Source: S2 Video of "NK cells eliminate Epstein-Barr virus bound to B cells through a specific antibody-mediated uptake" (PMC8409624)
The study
The authors mix human blood NK cells with B cells that carry EBV particles on their surface, add human serum with or without antibodies against EBV, and test how the NK cells respond and what happens to the particles.

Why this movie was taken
It is the live-imaging condition with serum from EBV-seronegative donors (EBV S-, 3%); a companion movie uses seropositive serum. NK cells are stained with CFSE (green). EBV particles from the B95.8 line are labelled with the membrane dye PKH26 (red) and were bound to B cells in the cold before mixing. B cells have no dye of their own and are seen in bright field (grey). Cells were mixed in poly-L-lysine-coated wells and left to settle for 5 min. Single panel, confocal, 63x objective, 37°C, one image about every 18 s; printed clock runs from 00:00 to 41:10 min:sec. No scale bar is visible in the frames seen.

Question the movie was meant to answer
With this serum, how do NK cells and particle-coated B cells behave towards each other, and where is the red signal over time?

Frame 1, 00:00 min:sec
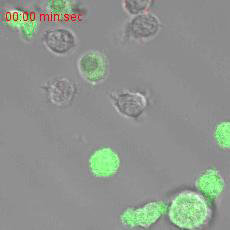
Peripheral blood NK cells are meeting B cells that carry EBV on their surface. The virus normally docks through gp350 onto the B-cell receptor CD21, and binding in the cold holds particles at the membrane because endocytosis stalls; at 37°C uptake can resume. NK cells crawl over neighbours, weighing activating against inhibitory signals. Their Fc receptor CD16 can add a strong activating signal, but only if IgG coats the target. Seronegative serum should lack EBV-specific IgG, so this condition probes what NK cells do, and where the particles go, without that bridge.

At the start, most NK and B cells are still apart. The CFSE-negative cells, presumably B cells, are intact, with granular interiors and short surface projections that suggest active membranes. PKH26 is sparse, clearest as faint traces at the edges of the touching B-cell pair, consistent with surface-bound virus, though a signal this weak cannot settle its location. Several NK cells are round, while one is elongated, as a migrating lymphocyte would be, and abuts a large, round CFSE-positive cell that another NK cell also touches. That large cell may be a swollen or activated NK cell. A dimmer CFSE-positive cell lies between B cells without clear contact. It excludes CFSE from a round compartment, perhaps its nucleus or a large vacuole, unlike the evenly filled cells, so I count it as an NK cell only by its dye. No NK–B synapse is evident yet.

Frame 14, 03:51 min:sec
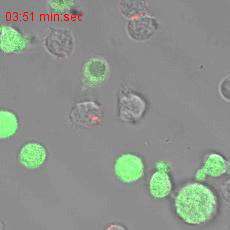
The B cells now show their EBV in discrete patches, while the NK cells crawl actively without forming a lasting synapse with the coated cells in view. In the B cell below the dim NK cell, PKH26 goes from barely visible to a cluster on one side that persists as the cell shifts and reshapes. In the B-cell pair, the lower cell carries PKH26 at its free edge and on a projection at 00:17–00:35, and by 03:15 the signal lies at the shared contact, which supports virus on the surface. Multivalent virus probably cross-links CD21, and warming lets the cortex sweep the complexes into a cap. But the B cell at the upper left shows a patch only from 02:39 to 03:33 and has all but lost it by 03:51, so patches also come and go as cells turn or change focus, and true gathering is not proved. Early endocytosis could also contribute.

Near the large CFSE-positive cell, two NK cells switch between elongated and pinched, bulb-and-neck shapes within tens of seconds, as expected of contractile, amoeboid lymphocytes. The dim NK cell comes close to the PKH26-bearing B cell around 02:22, but they separate. No clear PKH26 transfer to NK cells is visible, and the B cells remain intact.

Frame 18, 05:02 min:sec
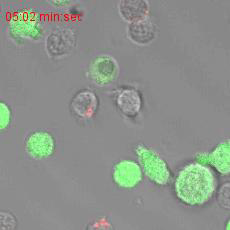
The B cells keep EBV in surface-associated patches, and the NK cells remain motile without engaging them stably. In the B cell below the dim NK cell, PKH26 briefly spreads into several specks, then compacts again at the same side as the cell changes from ragged to rounder. That persistence supports a polarised cap, although virus just beneath the membrane would look similar. A B cell at the lower edge of the field also shows a brighter cluster, but it has moved further into view. In the touching pair, signal weakens at the contact and appears along the upper cell's rim, so the earlier concentration there was not stable; redistribution or a focus change could explain this.

One NK cell beside the large CFSE-positive cell stretches, retracts and stretches again within about a minute, probably through actomyosin contraction, while another keeps its narrow extension against that cell. A further NK cell spreads lobes toward the upper-left B cell, the one whose EBV patch was visible until about 03:33 and is now out of view, without clear adhesion. No PKH26 transfer or B-cell death is evident.

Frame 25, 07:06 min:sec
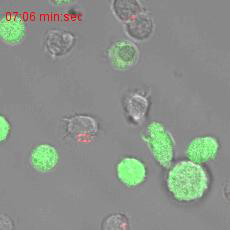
The NK cells keep probing B cells and letting go, with no sign yet of stable adhesion. The NK cell beside the large CFSE-positive cell rounds up by about 05:50, then re-extends a lobed front toward the B cell next to the central one, which shows no PKH26. The B cell draws out a tapered end on its side, the two tips seem to meet at 06:48, and a gap shows again by 07:06. Contact this brief suggests weak activation that never locks integrins into a synapse, but a target without visible virus says little about whether IgG and CD16 are missing a bridge. Its neighbour trades its narrow extension for a broader contact with the large cell, and the lobed NK cell rounds up and withdraws.

In the central B cell, EBV stays on one side while the cell moves away from the dim NK cell and reshapes, now resolving into several specks at the margin, which favours clustered particles at or just beneath the membrane. In the B-cell pair, PKH26 returns to the contact, so its earlier loss was probably temporary or focal. No transfer to NK cells is evident.

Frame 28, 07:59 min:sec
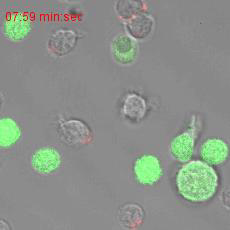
The NK cell that met the apparently PKH26-poor B cell abandons that contact and repolarises. Over about half a minute it pulls its front back and rounds up, then by 07:59 sends a thin process out from its far side, passing beside the B cell rather than onto it. Retraction this fast fits actomyosin contraction and a contact too weak to hold the cell. The dim NK cell has drawn in its edge and now seems to touch the lower B cell of the pair, a contact too recent to call a synapse.

The central B cell keeps its EBV polarised: the specks move round the margin, briefly string out along short projections, then compact opposite its filopodia-like extensions. This again favours a surface-associated cap, probably carried by cortical flow. In the pair, PKH26 lies at the contact and also on the upper cell's outer rim. A hint of PKH26 at the large CFSE-positive cell's edge is too weak to call transfer.

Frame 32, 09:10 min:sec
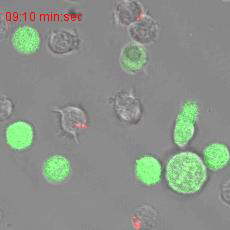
The NK cell that abandoned its B cell now stretches away from the large CFSE-positive cell without clearly leaving it. Within about 20 s the thin process widens as CFSE-filled cytoplasm enters it. The rear then narrows and a gap shows at 08:35–08:53, but by 09:10 its tapered end points back at the large cell with hardly any space between them, and the cell body carries a waist. Such stretching around a tethered or nearly tethered rear fits actomyosin-driven amoeboid movement. Its brief loss of CFSE from most of the body at 08:53 is probably movement out of the confocal plane, because bright field still shows the cell.

The dim NK cell keeps touching the lower B cell of the pair for over a minute, the longest NK–B contact so far. It neither flattens against that B cell nor takes up visible PKH26, so this looks like loose adhesion rather than a mature synapse.

The central B cell extends two long processes while its EBV stays polarised. By 09:10 PKH26 reaches inward from the margin, which could be early uptake or virus lying over the curved surface. In the lower B cell the specks compact to one side, and in the pair PKH26 gathers beside the contact.

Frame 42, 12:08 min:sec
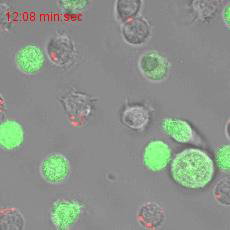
The NK cells keep making contacts that do not last. The dim NK cell lets go of the lower B cell of the pair by 09:46, drifts close again around 11:15 and is clear of it by 12:08, so that contact was loose adhesion. The central B cell reaches a process to a round NK cell at 09:46–10:04, its EBV on the far side, and is clear of it by 10:21. The NK cell tethered to the large CFSE-positive cell compacts against it by 10:04, re-extends, then swings its front toward the PKH26-poor B cell while trailing a CFSE-poor tail, probably a uropod. A gap to that B cell remains.

The central B cell carries its EBV opposite its ruffled, spiky front as it moves, which fits receptor complexes swept rearward by cortical flow. The lowest B cell instead shows PKH26 in patches around its rim, favouring virus at or near the surface. The upper-left B cell, beside a round NK cell, again shows a clear cluster, now facing that NK cell; rotation or focus could explain its return, and no transfer is evident.

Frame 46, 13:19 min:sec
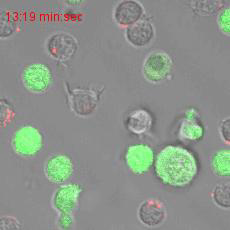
A virus-bearing B cell has now touched an NK cell with its EBV side, yet the pair let go within tens of seconds. The B cell beside the round NK cell meets it at about 12:26, with its PKH26 cluster at or next to the contact. By 13:01 a clear gap separates them, and the cluster is still on the B cell. Virus at the interface therefore did not hold this NK cell or visibly pass to it, as expected if no IgG links EBV to CD16.

The NK cell above the large CFSE-positive cell swings its front away from the PKH26-poor B cell by 12:44 and ends pinched, probably by actomyosin contraction.

In the lowest B cell, PKH26 shifts round the rim to the opposite pole and compacts; either the whole cell rolled or cortical flow carried a surface-associated cap. The central B cell keeps two long front processes, but its rear PKH26 fades and lies further inward. Early uptake is possible, though a focus change could look the same.

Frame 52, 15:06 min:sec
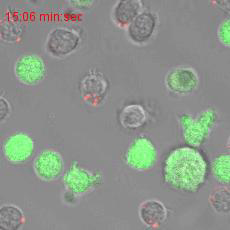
The NK cells keep changing direction without committing to a target. The one above the large CFSE-positive cell stretches by 14:13, bends to one side, then sends out a second process and is forked by 15:06, its base still at or near the large cell. Two fronts probably compete for actin polymerisation, as in lymphocytes with no dominant guiding cue. The lower-left NK cell likewise turns its front aside and sprouts several processes, keeping a CFSE-poor tail. The dim NK cell moves away from the B-cell pair, with no PKH26 on it.

The lowest B cell's EBV cap travels in one direction round the rim, about half a turn in under two minutes. Keeping compact while circling suits whole-cell rolling, though cap movement is possible. The central B cell retracts its long processes, and PKH26 flickers but is bright again at its rear margin by 15:06, so the fading I offered as possible uptake was more likely focal. Virus still shows only on B cells.

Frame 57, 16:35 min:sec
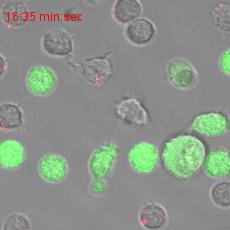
The NK cell above the large CFSE-positive cell resolves its competing fronts: the fork collapses within about 20 s, a new lobe briefly forms, and one elongated body remains, tethered by a tapered rear. By 16:35 it has shortened and swung along the large cell, away from the PKH26-poor B cell, probably as its rear contracts. The lower-left NK cell also settles on one front, and its CFSE-poor tail becomes a CFSE-filled knob, presumably as cytoplasm is squeezed rearward.

The clearest new contact is between B cells, and both carry virus. The central one is linked by a long process to the upper-left B cell, whose EBV cluster was seen until 14:48, by 15:24; the link shortens around 15:59 as the cells draw closer, then lengthens again and remains at 16:35. The central cell's EBV stays at the opposite, rear side, with no visible passage along the process.

The lowest B cell shows PKH26 on opposite rims at 15:24 and 16:17, so my single circling cap was too simple: several surface patches probably move in and out of focus. No transfer to NK cells is evident.

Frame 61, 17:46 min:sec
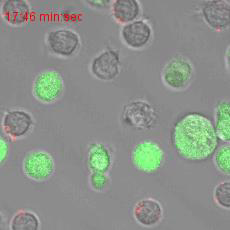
The NK cells still favour each other over virus-bearing targets. The one above the large CFSE-positive cell swings round its side, flattens along it by 17:10, then stretches away into a pinched shape, so even this broad contact is quickly remodelled. The lower-left NK cell keeps its waist and rear knob, suggesting sustained cortical contraction.

The PKH26-poor B cell near the large cell rounds up within about 20 s, re-expands and by 17:28 sends a process toward it, but has drawn this back by 17:46. Two B cells bring EBV-bearing rims to NK cells at 17:10. One, at the right edge of the field, is apart again by 17:46. The other, at the left edge, turns its EBV pole toward a bright NK cell, touches or nearly touches it at 17:10, and still lies close at 17:46. Neither NK cell gains visible PKH26.

The central B cell withdraws its long processes, ending its reach toward its neighbour. Its rear PKH26 brightens, then virtually vanishes by 17:28; such abrupt loss more likely reflects a focal change than uptake or shedding. The left-edge B cell carries part of its EBV on a small protrusion, which favours surface virus.

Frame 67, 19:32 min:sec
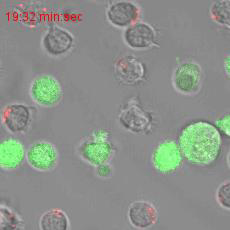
The B cells keep their EBV at the surface, and no NK cell forms a lasting contact with them. The central B cell crawls away with a spiky front, and PKH26 reappears at its rear by 18:04, so its earlier disappearance was focal. By 19:32 the signal lies further inward; early uptake or virus on the curved surface could explain that. In the lowest B cell, PKH26 moves progressively from one side over the top to the other in under two minutes. This brings whole-cell rolling or a drifting cap back into consideration. The pair's virus gathers at the contact, then spreads along the adjoining rim.

The NK cells again meet one another. A round one drifts against the large CFSE-positive cell by about 19:15, while the one already there rounds up and shifts outward until only a tapered process seems to reach it. The lower-left NK cell forks at 18:39, drops that shape within about 20 s, then pushes out a new lobe, its rear knob retained. No PKH26 transfer to NK cells is evident.

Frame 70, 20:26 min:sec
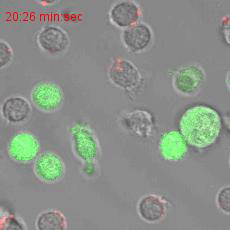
The NK cells go on polarising and clinging to one another rather than to virus-coated B cells. The lower-left NK cell pushes out a side lobe at 19:50, then streamlines into a long body with a ragged front and its rear knob still in place, probably because one actin-rich front has won. The round NK cell stays against the large CFSE-positive cell as both shift together, suggesting real adhesion, while the NK cell with the tapered process lets go and leaves view. The PKH26-poor B cell extends a process toward the round NK cell at 20:08, but withdraws it within about 20 s.

In the central B cell, EBV fades at 19:50 and returns at the rear margin, opposite the ruffled front; the inward signal I offered as possible uptake was more likely virus over the curved surface. The left-edge B cell's cap vanishes between 20:08 and 20:26 as the cell rounds, probably by rotating out of focus; the nearby NK cell gains no visible PKH26.

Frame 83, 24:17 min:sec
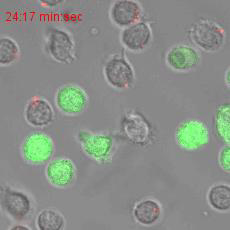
The B cells keep EBV in surface patches even as they reorganise their polarity. In the central one, the long processes point away from its EBV at 20:26, but by 20:43 a thin process links its EBV-bearing end to the B-cell pair, and at 21:01 long processes spring from beside the patch. By 23:06 filopodia-like extensions bristle from one end and PKH26 lies at the other, and at 24:17 a process again reaches the pair with virus at the far end. Rearward cortical flow could restore this arrangement, but it is not fixed, and whole-cell rotation could look similar. The pair's lower cell shows PKH26 on its free rim at 23:41, so it carries virus too. The left-edge B cell, now beside the round NK cells, touches or nearly touches the upper one around 21:01–21:55 with its EBV facing away; its cluster disappears and returns by 23:06, probably through focus.

The lower-left NK cell forks at 22:30, then turns toward the PKH26-poor B cell, dragging a CFSE-poor rear knob. It is closest at 23:59 but shortens by 24:17, when a thin B-cell process seems to bridge them. The round NK cell separates from the large CFSE-positive cell by 22:30 and meets it again at about 23:23, so their adhesion is intermittent. No PKH26 transfer to NK cells is evident.

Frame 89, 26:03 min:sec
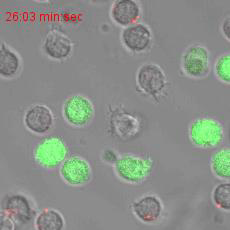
The NK cells again meet virus-bearing B cells and let go, this time with a large EBV cluster right at the interface. The B cell beside the round NK cell turns its PKH26 cap toward it and touches it by 24:52, yet a gap opens by 25:10. The cap disappears as they part, but the NK cell gains no visible PKH26. Faint specks return on the B cell's rim by 25:28, so rotation out of focus is likelier than transfer, though partial uptake or loss cannot be excluded. The same B cell then meets the bright NK cell below and separates again by 26:03. At the right edge, another B cell presents a PKH26-bearing rim to a round NK cell at 25:10–25:28; by 26:03 its visible PKH26 lies on the far side, and that NK cell shows none.

The lower-left NK cell breaks its apparent bridge to the PKH26-poor B cell by 24:35 and crawls away. Its CFSE-poor rear knob stays attached by a narrow neck, probably a constricted uropod.

The central B cell withdraws from the pair and re-polarises twice, while its EBV flickers between rear margin and interior, leaving internalisation unresolved. The lowest B cell carries its cluster opposite a new process, consistent with rearward capping.

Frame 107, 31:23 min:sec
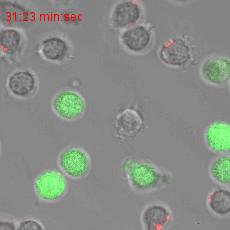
The crawling NK cell with the rear knob now meets the lowest B cell directly at its EBV patch, then lets go. It streamlines toward that cell and touches or nearly touches it from 27:50 to 28:26, PKH26 lying at or beside the contact, but is clear of it by 28:43. It then repolarises, its CFSE-poor tail swinging to the other side, and nears the B cell again at 30:30 before turning away by 31:23. The PKH26 remains on the B cell, with none visible on the NK cell. Virus at the interface again fails to sustain engagement, as expected without an IgG link to CD16. Resting human NK cells also form few contacts with other targets, but their conjugates lasted 29 min on average (PMC3945532), so these touches fall well short of a synapse.

The central B cell crawls to the dim NK cell and keeps its process-bearing front on or against it from 29:19 to about 30:12, leaving by 31:23. Its faded EBV reappears away from that contact by 30:30, favouring surface virus over complete uptake. PKH26 also returns to the B cell beside the round NK cell by 27:50, weakening the case for earlier transfer. Two rounded NK cells separate and touch again; no B-cell death is evident.

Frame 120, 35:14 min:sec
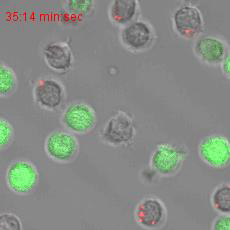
The NK cells meet virus face-on for longer than before and still do not hold on. The central B cell turns its EBV cap to the dim NK cell from 33:10; the cap touches or nearly touches it at 33:28 and again at 34:39–34:57, and the two are still close at 35:14. In two minutes the dim NK cell neither flattens nor gains visible PKH26, so virus at the interface alone does not start a synapse here. The cap's absence at 33:45–34:03 was probably focal.

The NK cell with the rear knob repolarises twice. Its knob comes close to the lowest B cell's EBV patch at 31:59 and, faintly CFSE-filled, again at 34:03; they are apart by 34:39 with the PKH26 still on the B cell. A non-adhesive uropod would behave this way even with virus nearby. At the same NK cell's other side, the PKH26-poor B cell touches it with a process at 33:28 and withdraws.

The upper-left and left-edge B cells send processes to or near the upper round NK cell. The left-edge one stays beside it, touching on and off from 33:10, with its PKH26 on the far side after 34:03. The two lower rounded NK cells separate, and the dimmer one then meets that upper NK cell. No PKH26 transfer or B-cell death is evident.

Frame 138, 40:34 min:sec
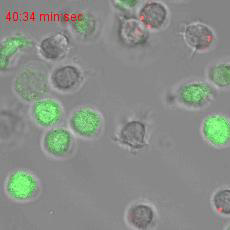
The NK cells cluster with one another while B cells pass among them without being held. The left-edge B cell leaves the upper round NK cell by about 36:25, moves in among three CFSE-positive cells by 37:54, touches or nearly touches two at 38:48, and is clear of the upper NK cell by 39:23, intact. Its PKH26 is out of view during those touches and returns faintly afterwards, so this tests engagement only weakly. Another NK cell extends to the upper-left B cell at about 39:05–39:23 and has drawn back by 39:59.

The central B cell turns its EBV away and separates from the dim NK cell by 35:50, comes close again at 38:30–38:48 with its EBV on the far side, then leaves carrying the cap. The rear-knob NK cell streamlines toward the dim NK cell, its uropod trailing and filling briefly with CFSE at 38:12. A large, pale, mottled CFSE-positive cell enters from the opposite side to where the earlier large cell left, so it is probably another cell, one that has lost dye and may be dying.

In the B-cell pair, still joined, PKH26 collects at the contact, then shows on both cells by 40:34. The lower cell carried virus earlier, and its focus has changed, so this is no evidence of transfer. No transfer to NK cells is evident.

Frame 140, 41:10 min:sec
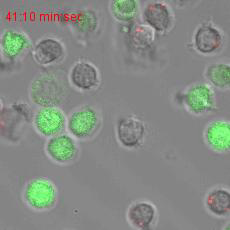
The movie ends with the NK cells still failing to hold virus-bearing B cells, and with recognisable EBV only on B cells. The upper-left B cell, its EBV out of view, stretches processes toward the elongated NK cell at 40:52; that NK cell then rounds up, leaving at most a fine tip-to-tip contact. The rear-knob NK cell also shortens, its CFSE-poor uropod still trailing, while the three rounded NK cells draw together.

The central B cell's EBV vanishes at 40:52 and returns faintly on the same side, opposite its projections; the lowest B cell's patch brightens opposite a short process, then dims. Such reversals favour surface patches moving through focus over uptake or loss. In the pair, PKH26 remains on both cells, as it was earlier. The lower cell has turned bright and ragged, with dark blurred material around it and a CFSE speck nearby, as another CFSE-positive cell closes in. It has probably lifted out of the focal plane, but damage cannot be excluded.

Over 41 minutes, the brief contacts fit NK cells lacking an IgG bridge to CD16, but only comparison with the seropositive companion can test that. Some internalisation in B cells remains possible.

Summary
EBV normally docks through gp350 onto B-cell CD21, while NK cells sample neighbours and can be strongly activated through CD16 if IgG coats the target. Here, in seronegative serum, virus-bearing B cells and NK cells mixed for 41 minutes without lasting engagement in view. PKH26 was faint at 00:00 and clear in patches on B cells by 03:51, perhaps through CD21 cross-linking and cortical flow, though cells turning through focus also made patches appear and vanish. The patches lay largely at or near the margin throughout; some uptake remains possible. A few NK cells crawled and repolarised repeatedly, while many stayed round. Their contacts with virus-bearing B cells lasted from tens of seconds to about two minutes (12:26, 24:52, 27:50, 33:10–35:14), even with EBV at or beside the interface, and none flattened into a synapse. NK cells touched one another more persistently, and one B-cell pair stayed joined for the whole movie. No B-cell death was certain, though one cell of that pair looked abnormal at the end.

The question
With this serum, NK cells and particle-coated B cells touch briefly and separate, and PKH26 is recognisable only on B cells. Virus patches are clear at 09:10, 23:23 and 34:39; the most informative encounters are 12:26–13:01, 24:52–25:10, 27:50–28:43 and 33:10–35:50, when virus lay at or beside an NK cell yet no signal appeared on it. The seropositive companion differs: one NK cell stays on a virus-bearing B cell for roughly 20 minutes, spreading broadly along it for part of that time, and PKH26 specks lie over CFSE-filled NK cells in more than a dozen frames. The same search finds none here, so transfer on that scale would have been noticed. This supports antibody as the missing bridge, but each movie follows few cells in one focal plane, sera may differ in other ways, and CD16 was not blocked, so rare transfer and other causes remain possible.

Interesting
1. B cells often carry EBV opposite their projections (09:10, 16:35; lowest cell, 26:03). This could be a rearward cap that keeps virus away from the exploratory front. I am only moderately confident: at 21:01 the central cell's processes arise beside its EBV, and rolling could mimic a cap. Three-dimensional imaging with labelled CD21 and actin inhibition would test it.

2. One NK cell keeps a rear knob on a narrow neck that repeatedly loses and regains CFSE (16:35, 26:03, 38:12). It is probably a constricted uropod that exchanges cytoplasm or moves through the focal plane, and might limit adhesion there. The knob is clear, but its identity and function are uncertain. Uropod markers, photobleaching of CFSE and myosin inhibition would help.

3. The B-cell pair stays joined for 41 minutes, far longer than any NK–B contact, with PKH26 often concentrated at the junction (10:21, 26:03). Virus might bridge CD21 on the two cells, or cortical flow might carry it there. Both cells showed PKH26 early (00:17–00:53) and again at 23:41, so its presence on both at 41:10 does not show transfer. Confidence is low. Pairing separately labelled coated and uncoated B cells, with and without gp350 blockade, would distinguish these.

